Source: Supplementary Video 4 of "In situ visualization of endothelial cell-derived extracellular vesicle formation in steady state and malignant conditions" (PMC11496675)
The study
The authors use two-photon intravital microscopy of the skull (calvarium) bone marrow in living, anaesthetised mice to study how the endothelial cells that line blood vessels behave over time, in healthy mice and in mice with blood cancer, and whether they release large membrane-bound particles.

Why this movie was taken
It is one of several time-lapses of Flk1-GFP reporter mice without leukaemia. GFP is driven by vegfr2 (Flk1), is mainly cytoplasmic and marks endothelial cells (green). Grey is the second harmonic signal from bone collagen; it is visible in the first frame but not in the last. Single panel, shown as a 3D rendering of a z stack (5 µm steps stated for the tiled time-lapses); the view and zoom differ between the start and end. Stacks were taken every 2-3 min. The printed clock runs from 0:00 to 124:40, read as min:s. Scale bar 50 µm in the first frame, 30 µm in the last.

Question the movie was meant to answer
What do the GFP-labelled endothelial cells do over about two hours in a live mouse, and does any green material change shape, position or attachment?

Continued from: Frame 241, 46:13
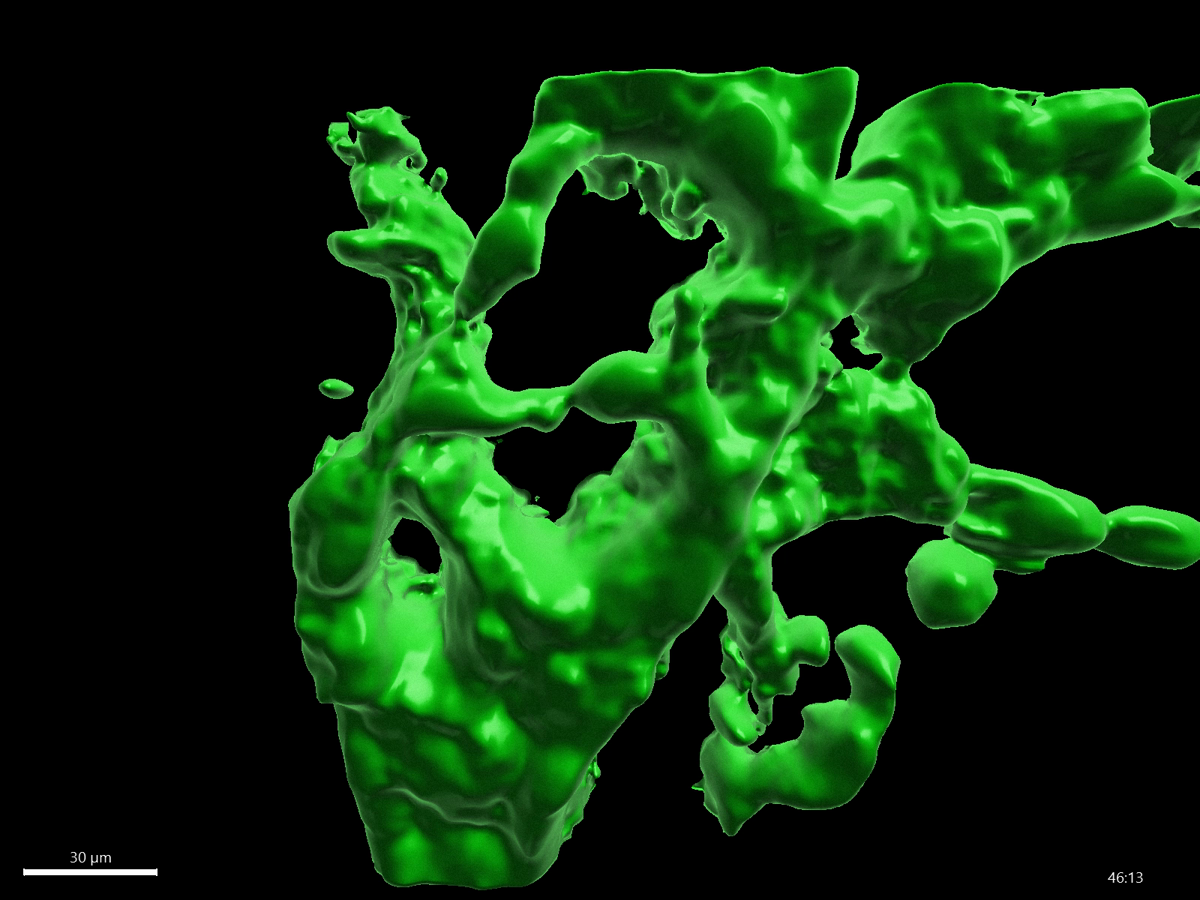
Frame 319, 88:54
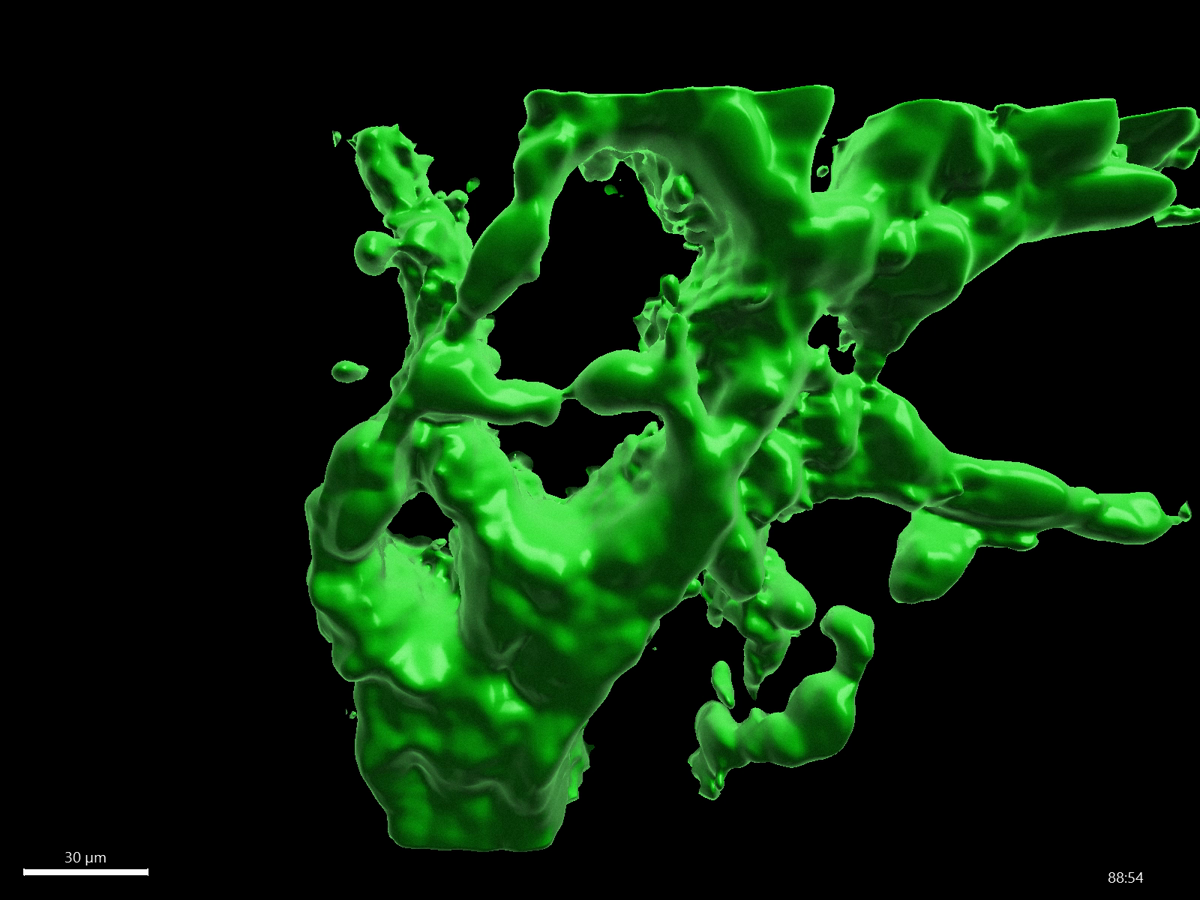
The endothelium holds its main network over these 43 minutes while its side processes keep changing shape. On the upper trunk beside the large loop, a flat shelf contracts into a finger-like lobe by about 60 minutes, hangs by a thin neck at about 66 and is now a ball roughly 9 µm across. Cortical tension gathering cytoplasm into a bud could do this; it remains attached. The finger-like process above the bridge also necks: its tip stands apart at about 80 minutes, rejoins, and is apart again now, so it is a bud near separation rather than a released piece.

The small oval stays several micrometres from the wall but drops out of view for one stack at about 48-51 minutes, so it lies close to the detection cutoff. Flow would have swept it away; it is probably lodged in tissue or held by an unseen tether.

The chain's sphere has lengthened into a lobe broadly joined to its neighbour, so rounding here was reversible. The hook becomes slimmer and more beaded, though fading GFP could exaggerate this. The bridge opens by about 2 µm for one stack at 54-57 minutes and rejoins, so it shows no lasting rupture.

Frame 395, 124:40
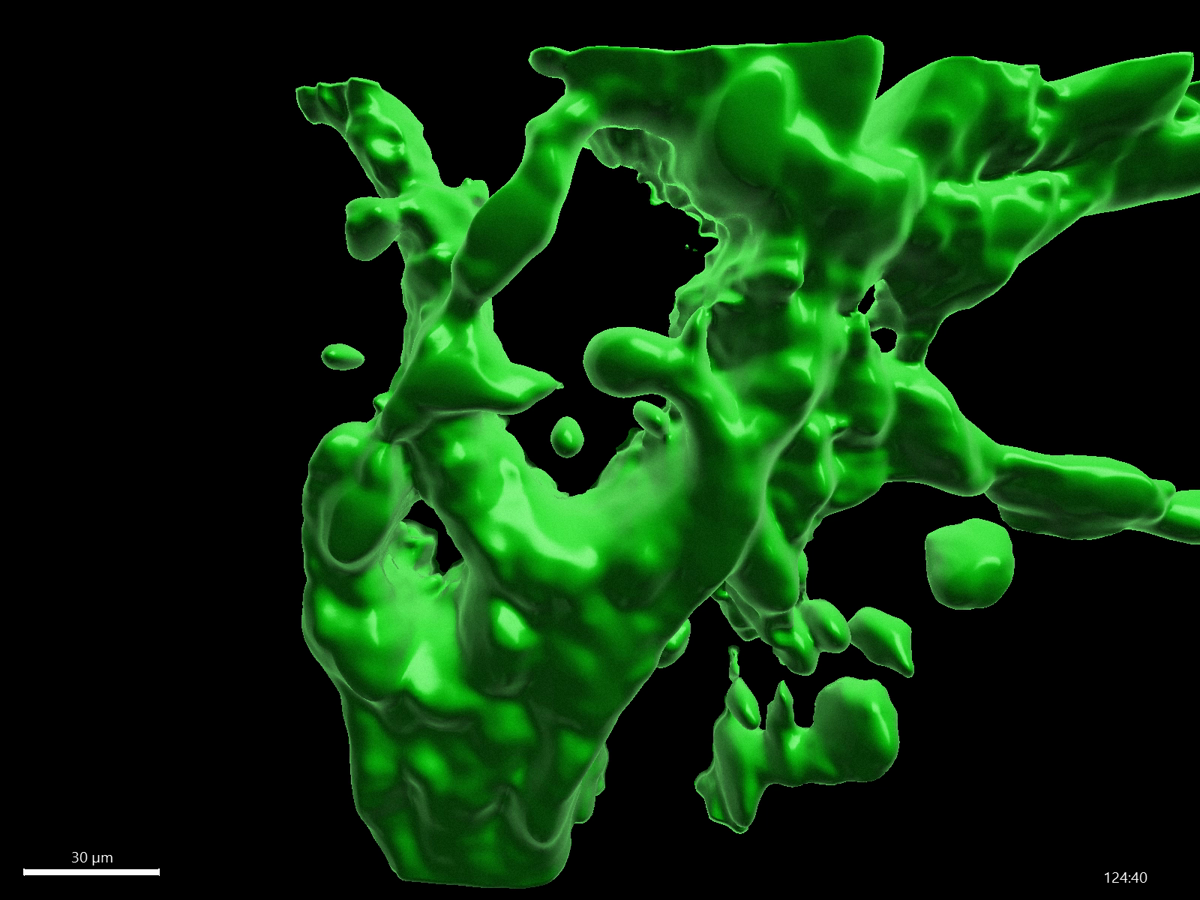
The healthy endothelium keeps its main trunks and loops, but its thin processes now neck, part and leave rounded pieces. The bridge is open at 96:34; at 99:18 a droplet roughly 8 by 11 µm hangs between its ends, tapering toward one drawn-out stump. The swelling that had hung at this neck is gone, so the droplet probably pinched from it. The bridge rejoins by 102:02. The droplet tapers back to touch it at 108:03 and 113:32, then stays clear. From 116:16 the bridge is open to the end, but the gap swings between about 2 and 5.5 µm and the stumps alternate between round and pointed, so the final 15 µm knob is weak evidence of recoil.

The finger-like process repeats this: its tip swells on a thin neck at 99:18, appears as a separate ball from 102:02, enlarges from about 7 to 10 µm and vanishes at 116:16, its fate unknown.

The trunk's bud looks detached at 91-93 minutes but rejoins, as does the hook's tip before parting again. The chain's lobe rounds to about 20 µm and ends with a clear gap. A small body appears under the knob only in the last stack. Total GFP loss at 93:50-96:01 is missing data. Light damage and unseen tethers remain possible.

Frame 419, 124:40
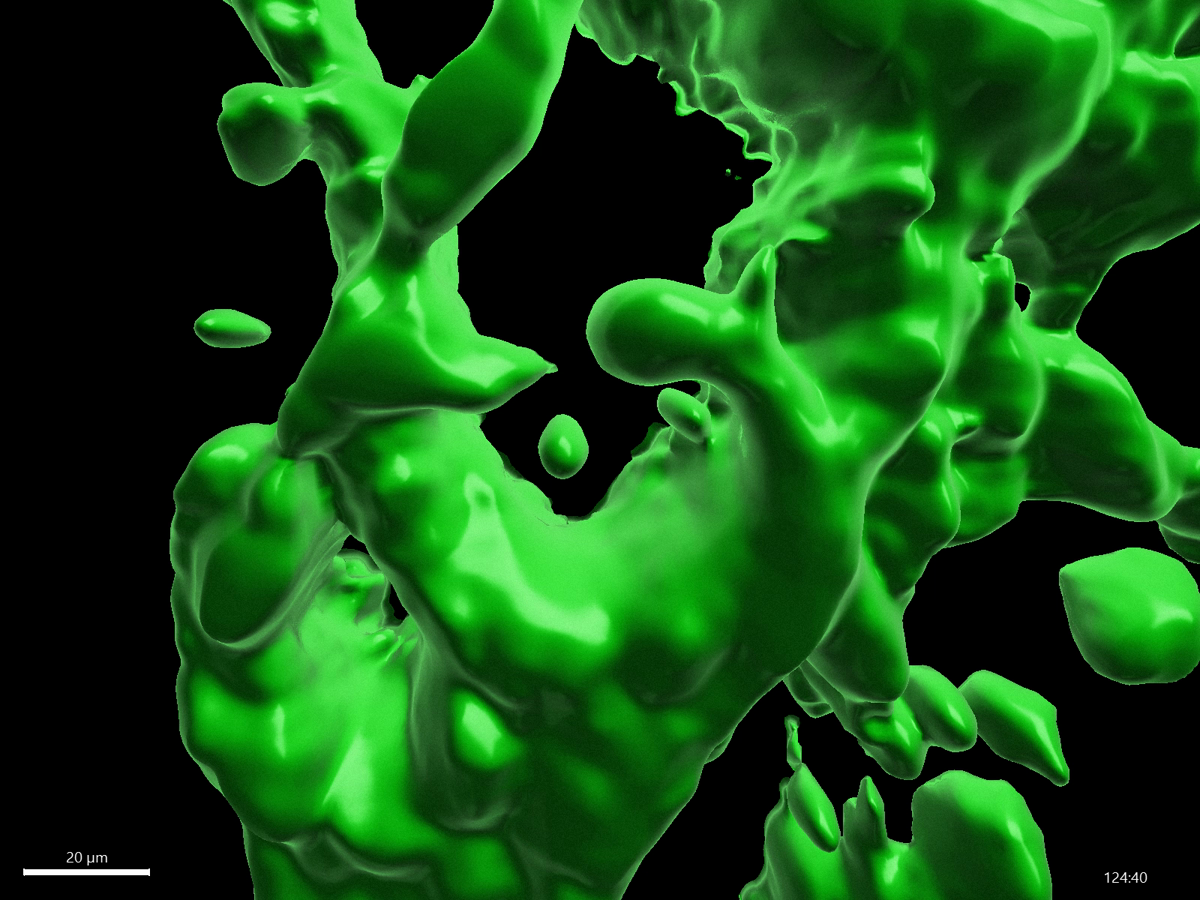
No biological time passes here: the clock stays at 124:40, and the closer, slightly shifted view only re-examines the endothelium's final state. The changing outlines are therefore not movement or shedding.

The bridge still looks severed, with about 5 µm between its blunt and pointed stumps. The 7-10 µm droplet remains clear of both stumps and of the trunk below, so its separation is unlikely to be a trick of one viewing angle. A thin GFP-poor tether could still escape the surface cutoff. Fine struts beside the small body under the knob show that delicate endothelial links do exist here.

One earlier reading weakens: the chain's lobe, which I called rounded, shows a pointed corner from here. Its shape is thus a poor guide to cortical tension, although some distortion comes from perspective.

Overall, the movie supports stable vessel trunks with local process retraction and probable release of a few cytoplasmic pieces. It cannot establish their contents, membrane integrity or fate.

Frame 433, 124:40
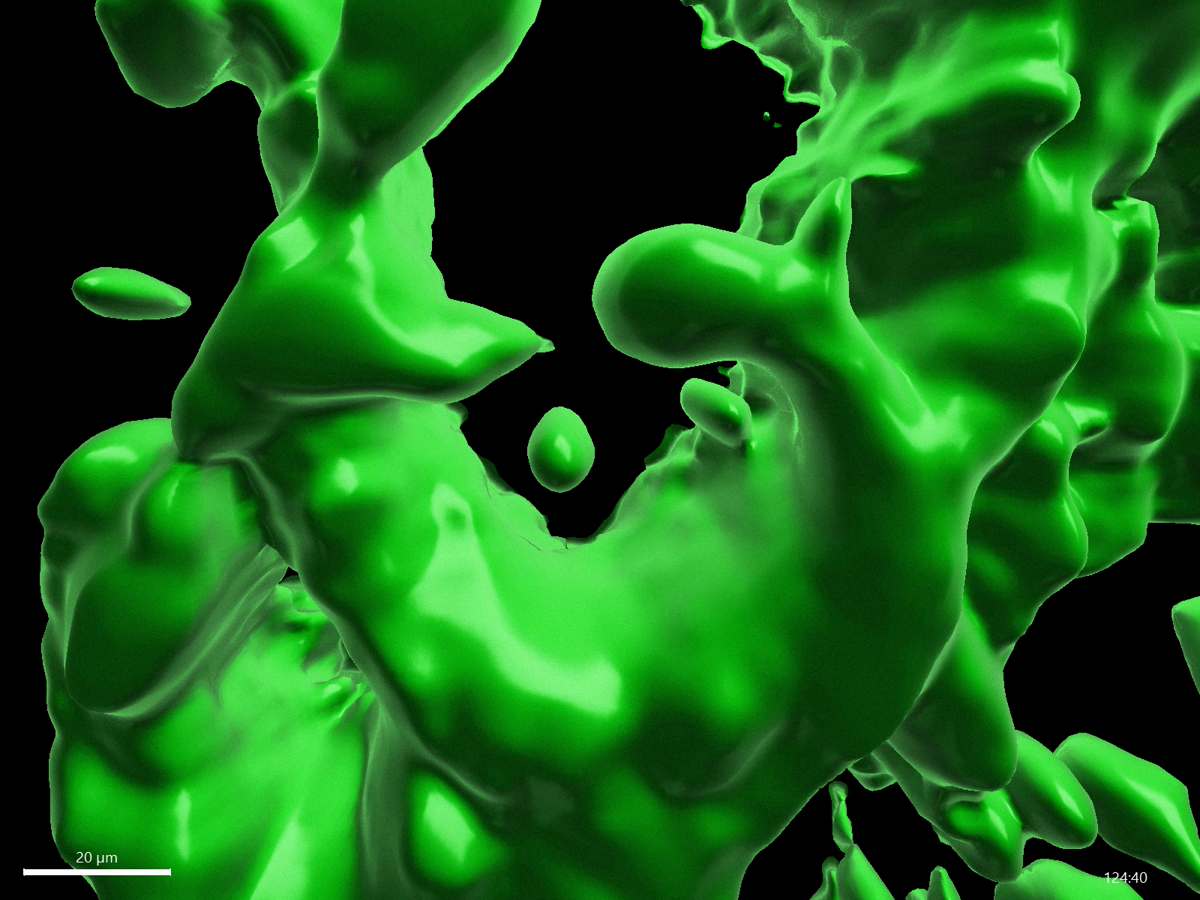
The endothelium does nothing new here: the clock stays at 124:40 and only the view moves in and turns slightly. The bridge stumps remain apart, one blunt and one pointed, and the droplet in the opening between them stays clear of every wall, so a second viewpoint again supports a real separation at this detection level.

My droplet and oval sizes should be treated as rough, because these pieces enlarge by about a third or more while the scale bar lengthens by only a sixth; perspective, not swelling, explains this.

The droplet's position matters biologically. It has lingered near the failed neck for about 25 minutes, touching the bridge on and off for the first 16, which is hard to reconcile with free blood flow. It was probably tethered then, and now sits among unlabelled marrow cells outside the vessel or is still held by a tether without detectable GFP. A flow marker would be needed to tell whether such pieces can enter the circulation.

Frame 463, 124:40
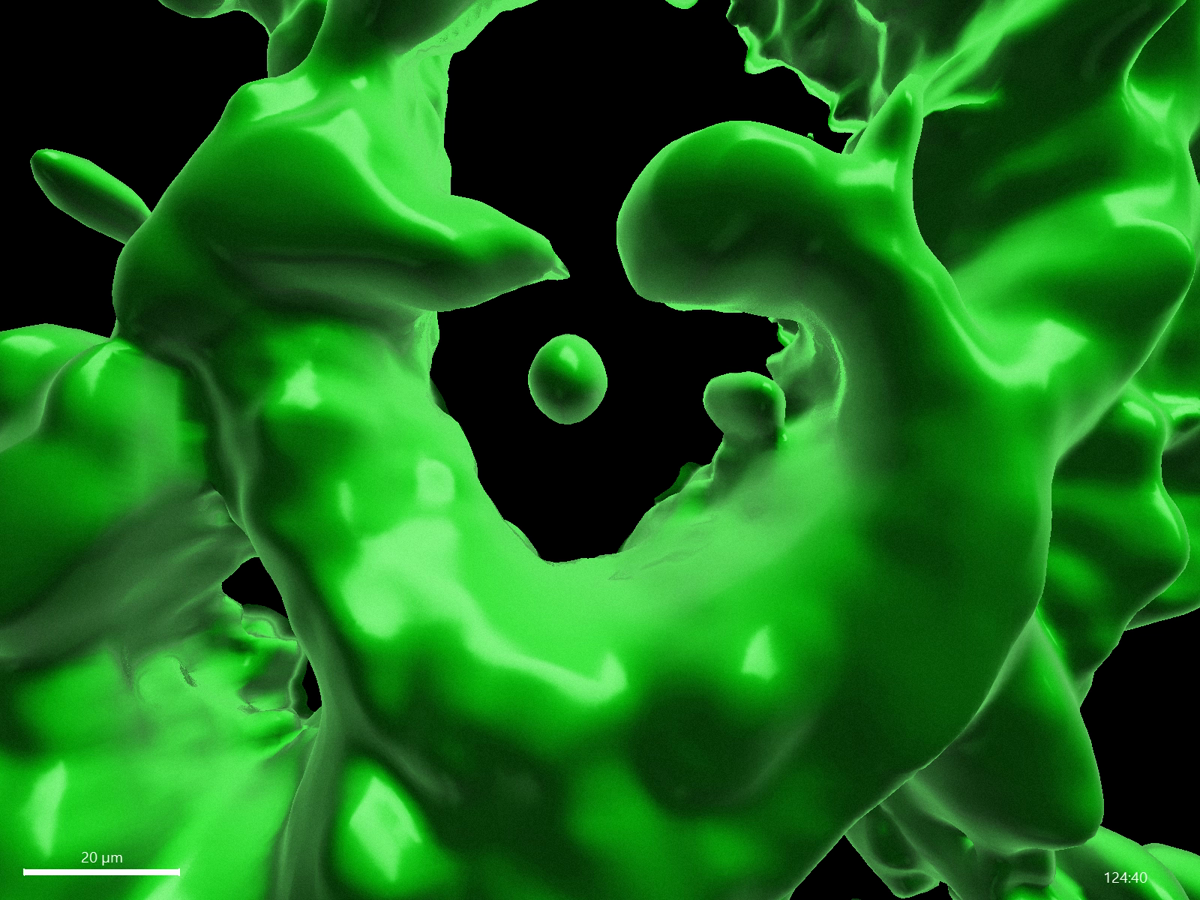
The endothelium has no time to act here, since the clock stays at 124:40 and only the viewpoint tilts and moves closer. The severed bridge still shows clear space between its blunt and pointed stumps, roughly 6 µm in this projection. The droplet stays free of every wall from this angle too and now looks nearly round. Compact cytoplasm under membrane tension would take that shape, but surface smoothing and the 5 µm z steps could also round it.

The small oval, drawn out into an elongated piece behind the pointed stump's trunk, seems to come into contact with the wall, but this is overlap: it stood clear a moment earlier at the same time point. The small body under the knob, by contrast, now appears to rise from the vessel wall on a short stalk, so it is more likely an attached bud than a released particle. Attached and separate-looking pieces therefore sit side by side, and GFP-poor tethers remain possible.

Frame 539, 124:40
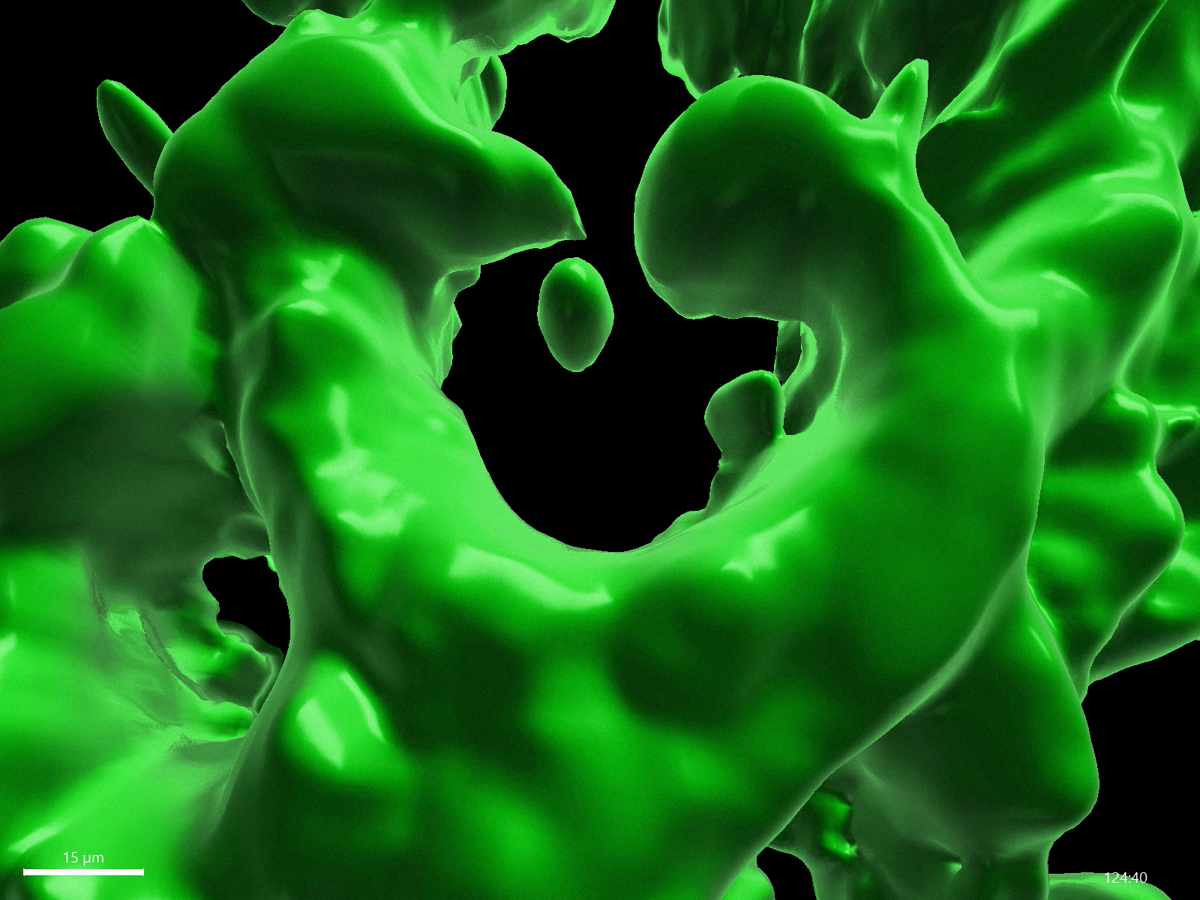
The endothelium does nothing new here: the clock stays at 124:40 and only the viewpoint tilts. The pointed and blunt bridge stumps still stand about 6-7 µm apart. The droplet now seems to lie just 2-3 µm below the pointed tip, but it stood farther off from the earlier angle at this same time point, so this is projection, not reattachment. It remains free of every wall at this detection level.

I called the droplet nearly round, but from here it is clearly oval, roughly 9 by 14 µm. The blunt knob also looks taller from this side. Axial blur and the 5 µm z steps probably stretch both, so neither outline is good evidence for membrane tension, and the droplet's true volume is uncertain.

The small body under the knob again joins the vessel wall through a stalk, which strengthens its reading as an attached bud. The droplet thus remains a probable released piece of endothelial cytoplasm, though a GFP-poor tether cannot be excluded.

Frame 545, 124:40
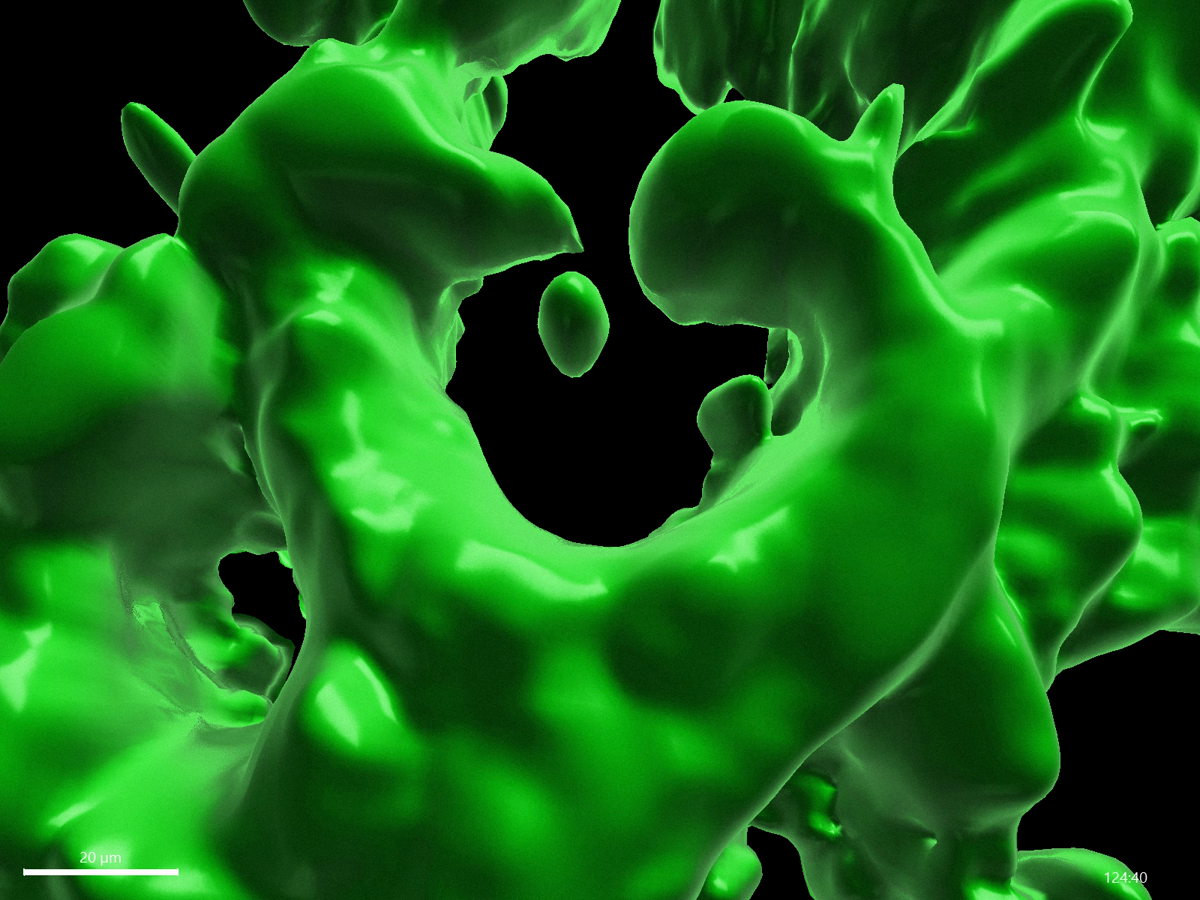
The endothelium does nothing new here: the clock stays at 124:40, and the view only draws back and shifts slightly. The bridge stumps remain about 6 µm apart, and the droplet still measures roughly 9 by 14 µm and lies 2-3 µm from the pointed tip in projection. That constancy comes from redrawing one image stack, so it adds no evidence that the pieces stay apart over time.

The small body keeps its stalk on the vessel wall, and a slender strut still arches beside it under the blunt knob. An attached bud and a probable released piece therefore lie within the same opening. This would fit local budding and pinching of endothelial cytoplasm, but a single time point cannot show whether the bud would later detach or be drawn back.

